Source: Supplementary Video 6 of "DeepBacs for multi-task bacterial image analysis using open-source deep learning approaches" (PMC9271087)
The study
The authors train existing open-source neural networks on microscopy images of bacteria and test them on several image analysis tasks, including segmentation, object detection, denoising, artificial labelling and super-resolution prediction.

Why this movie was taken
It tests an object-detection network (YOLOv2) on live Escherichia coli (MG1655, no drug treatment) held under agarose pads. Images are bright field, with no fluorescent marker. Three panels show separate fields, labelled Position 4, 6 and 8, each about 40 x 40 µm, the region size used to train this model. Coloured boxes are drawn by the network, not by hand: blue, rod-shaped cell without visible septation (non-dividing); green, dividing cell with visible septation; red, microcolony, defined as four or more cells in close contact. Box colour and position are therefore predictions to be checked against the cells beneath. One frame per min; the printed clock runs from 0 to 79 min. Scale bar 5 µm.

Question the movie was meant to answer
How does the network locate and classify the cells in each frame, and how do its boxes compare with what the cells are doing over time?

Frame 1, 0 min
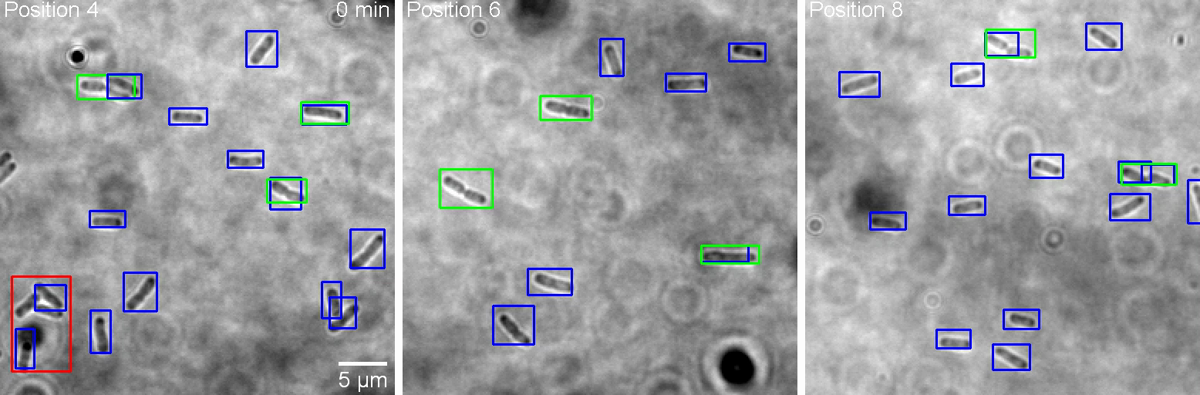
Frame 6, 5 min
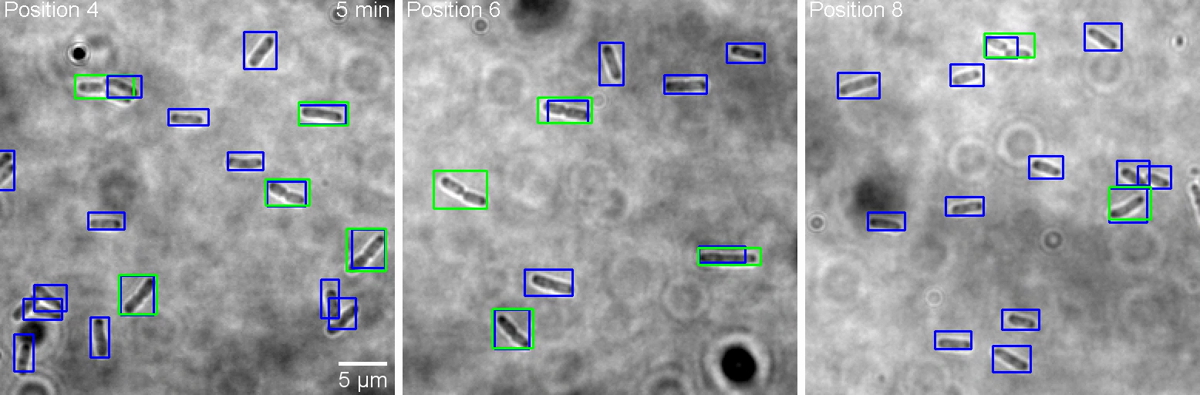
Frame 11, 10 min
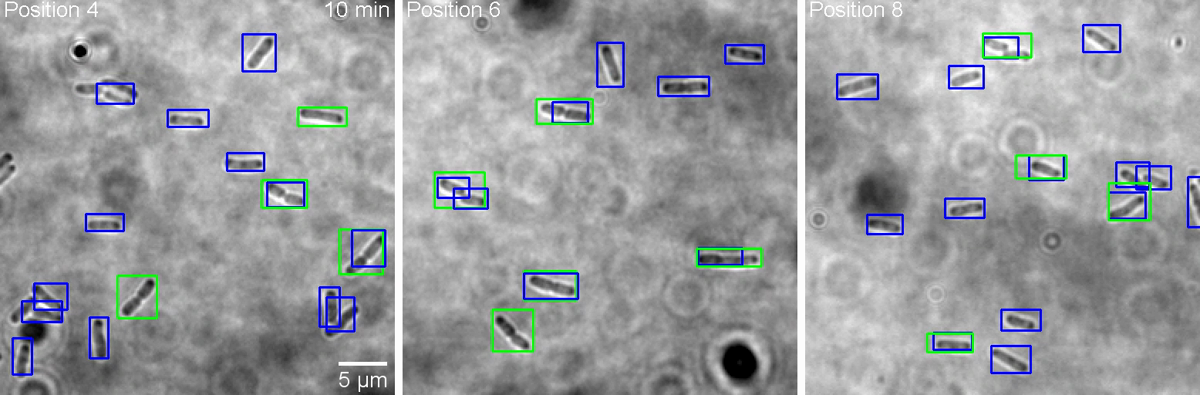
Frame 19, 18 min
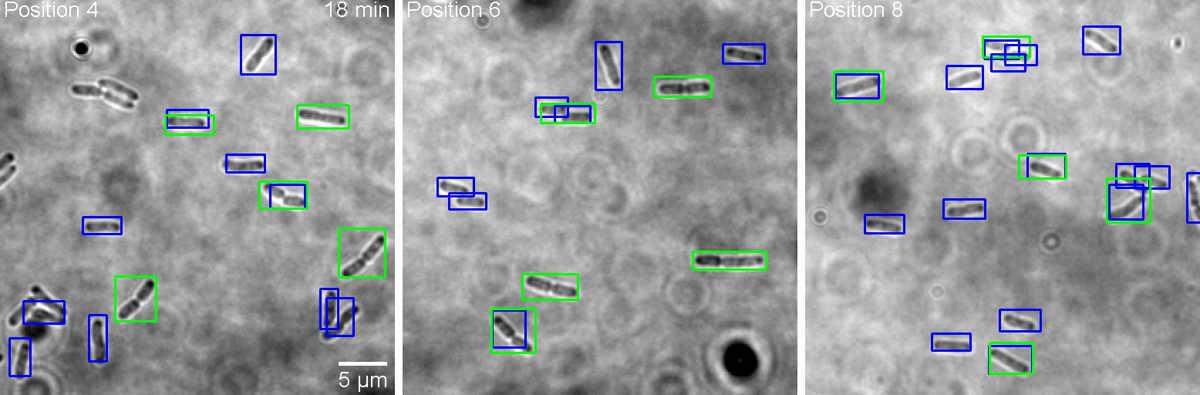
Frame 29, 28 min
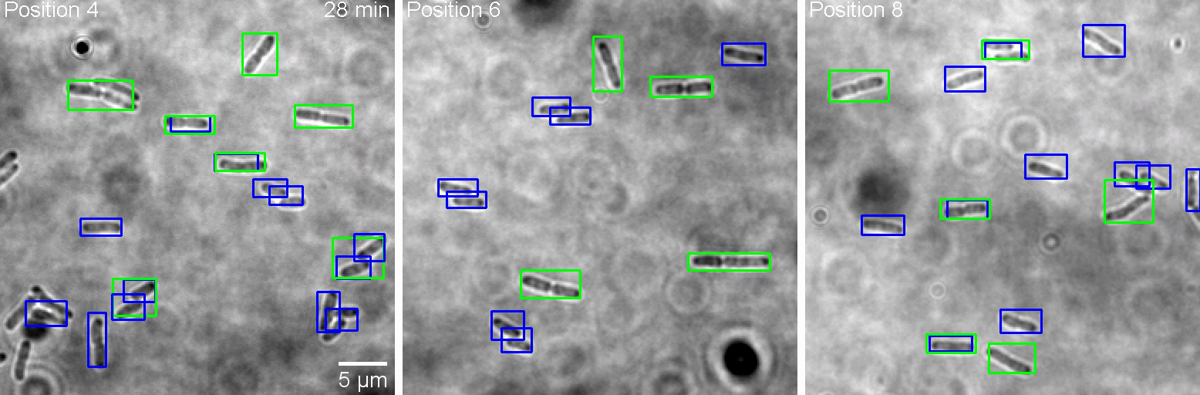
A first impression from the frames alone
Specific growth rate appears to rise during the first 20–40 min instead of staying constant. The lone rod's noted lengths are about 3.2 µm at 0 min, 3.8 at 20, 4.9 at 40 and 6.7 at 62 min. These imply doubling times of roughly 80, 55 and 49 min in successive intervals, so growth is faster than a single exponential. Early growth was also hard to see in other isolated rods. Likely causes are recovery after mounting (temperature, nutrients, oxygen) or a cell-cycle-dependent rise in elongation as septal synthesis is added. The two differ: recovery follows clock time in every cell, while the cell-cycle effect follows each cell's age. This is one cell with coarse length estimates.

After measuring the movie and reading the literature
Bacteria show no slow start on pads
The first reader thought the bacteria grew slowly at first and then sped up, but re-measuring that cell, 16 other rods and two sister movies shows no common slow start: the cells double about every 50 to 60 minutes from the first recorded minutes.

Two limits come first. Founder cells were born before the movie, so growth cannot be aligned on true age. And no imaging temperature or waiting time was found for this series, so recovery before the first frame is untestable. What can be tested is whether growth is slow in the first 20 recorded minutes.

A cell growing exponentially gives a straight line of log length against time. The first reader saw one rod in Position 4 bend upwards. Measured again, with boxes removed, that rod grows from about 3.0 to 6.0 um in an hour. Its doubling times in three intervals are 51, 60 and 50 min from an edge profile and 43, 79 and 44 min from a fitted outline: noisy, but the first interval is not slow. The bend the claim needs is about two bootstrap deviations away, so this rod alone is suggestive, not decisive.

Across the fields, 8 of 15 rods rise from the first to the second 20 min and 7 fall, with a mean difference of zero; five of 15 do rise by the claimed amount. Boxes cover the poles, and this test would see the claimed rise at only about two standard errors.

Sister movies carry more weight. In Supplementary Video 3, 14 lineages grow at 0.0119 and then 0.0117 per min by robust slopes; 7 of 14 rise and only one by the claimed amount. The claimed rise lies about seven standard errors away, and an injected rise is recovered. Ordinary least squares gives +0.0024 +- 0.0017, which would not exclude it, and summed areas also rise. Mask areas of several lineages jump near frame 21; the median curve is flat even by least squares, so I trust the robust result. In Video 10, 2 of 5 cells rise and the mean change is +0.0003 +- 0.0010.

So what is seen, in 17 rods, 14 lineages and 5 cells, is growth with no common slow start. The cause of the first reader's impression is inferred: three of its four lengths match network box widths rather than poles, the first does not.

The paper plots no growth curve for this series in what I viewed and calls the Video 3 cells exponentially growing. Constant growth on a pad is known (PMC7685484). A modest rise late in the cycle is published (PMC8727026); neither it nor a small later rise in Video 3 is settled here.

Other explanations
1. Recovery after mounting, by clock: about 3% at the claimed size. It needs a slow first 20 min in every cell; 7 of 14 (Video 3), 7 of 15 (main) and 3 of 5 (Video 10) go the other way. Recovery completed before frame 1 cannot be tested: no imaging temperature or waiting time was found.

2. Cell-cycle rise at the claimed size: about 3%. End-aligned test in the main movie +0.0015 +- 0.0018, 9 of 16 up, weak; in Video 10 the last 15 minus previous 15 min is up in 2 of 5. True birth times are not seen for founder cells, so the full age alignment cannot be run. A modest late rise as in PMC8727026 is not excluded.

3. Small later rise by clock: cannot tell. Video 3 40-80 minus 0-40: +0.0010 +- 0.0004, 10 of 14; 20-40 to 40-60: +0.0008 +- 0.0003, 10 of 14, P=0.04 uncorrected among ten comparisons; least squares gives the opposite sign, -0.0012 +- 0.0010. Median curve 0.0117, 0.0119, 0.0123, 0.0127. Filled gaps between sister cells could produce it.

4. Focus or halo bias: contrast energy changes from 4.8 to about 5.6-5.9, with more cells present. Not separately tested.

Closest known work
PMC8727026 (Kar et al. 2021, eLife; opened by keyword) is nearest: E. coli length growth is faster than exponential late in the cycle, and some statistical plots mislead about growth mode. Same question; differs in aligning many full cycles by age. My data neither show nor exclude so small an effect.

PMC7685484 (SiCTeC 2020; opened by keyword): MG1655 on a pad at 37 C after 37 C culture grew at an approximately constant rate for 70 min (n=301); a first 30 to 37 C upshift raised the rate only about 14% in 10 min. The first resembles my result; the second is a recorded slow adaptation.

PMC11996336 (opened, abstract only): model of super-exponential elongation.

Nothing is left as new.

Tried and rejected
Blob threshold on the lone rod merged with shadow. First edge profile used a wrong axis; its flat first 20 min (rate 0) would have favoured the claim, but the axis angle of about -12 degrees disagrees with the near-horizontal rod. First capsule run gave no output. B, F, G, M, V rejected on overlay, a judgement by eye. Video 10 used only before daughters separate.

Results that lean towards the claim: Video 3 summed lineages 0.0116 then 0.0131, least squares +0.0024 +- 0.0017, and a whole-area crop 0.0142 then 0.0177 at threshold 60 and similarly at three others. Mask jumps near frame 21 and cells crossing the crop edge may explain these. By contrast whole-panel area in a check gives about 0.0103 then 0.0095. The width check in a check failed. My first report's '10 standard errors' used the injected error; the real paired error gives about 7.

Video 4: total outlined area rises about 0.004/min, so slow growth is visible; its median area quickens in the second half (435-458, then 458-518 px), as recovering cells might, with object count falling 75 to 70.

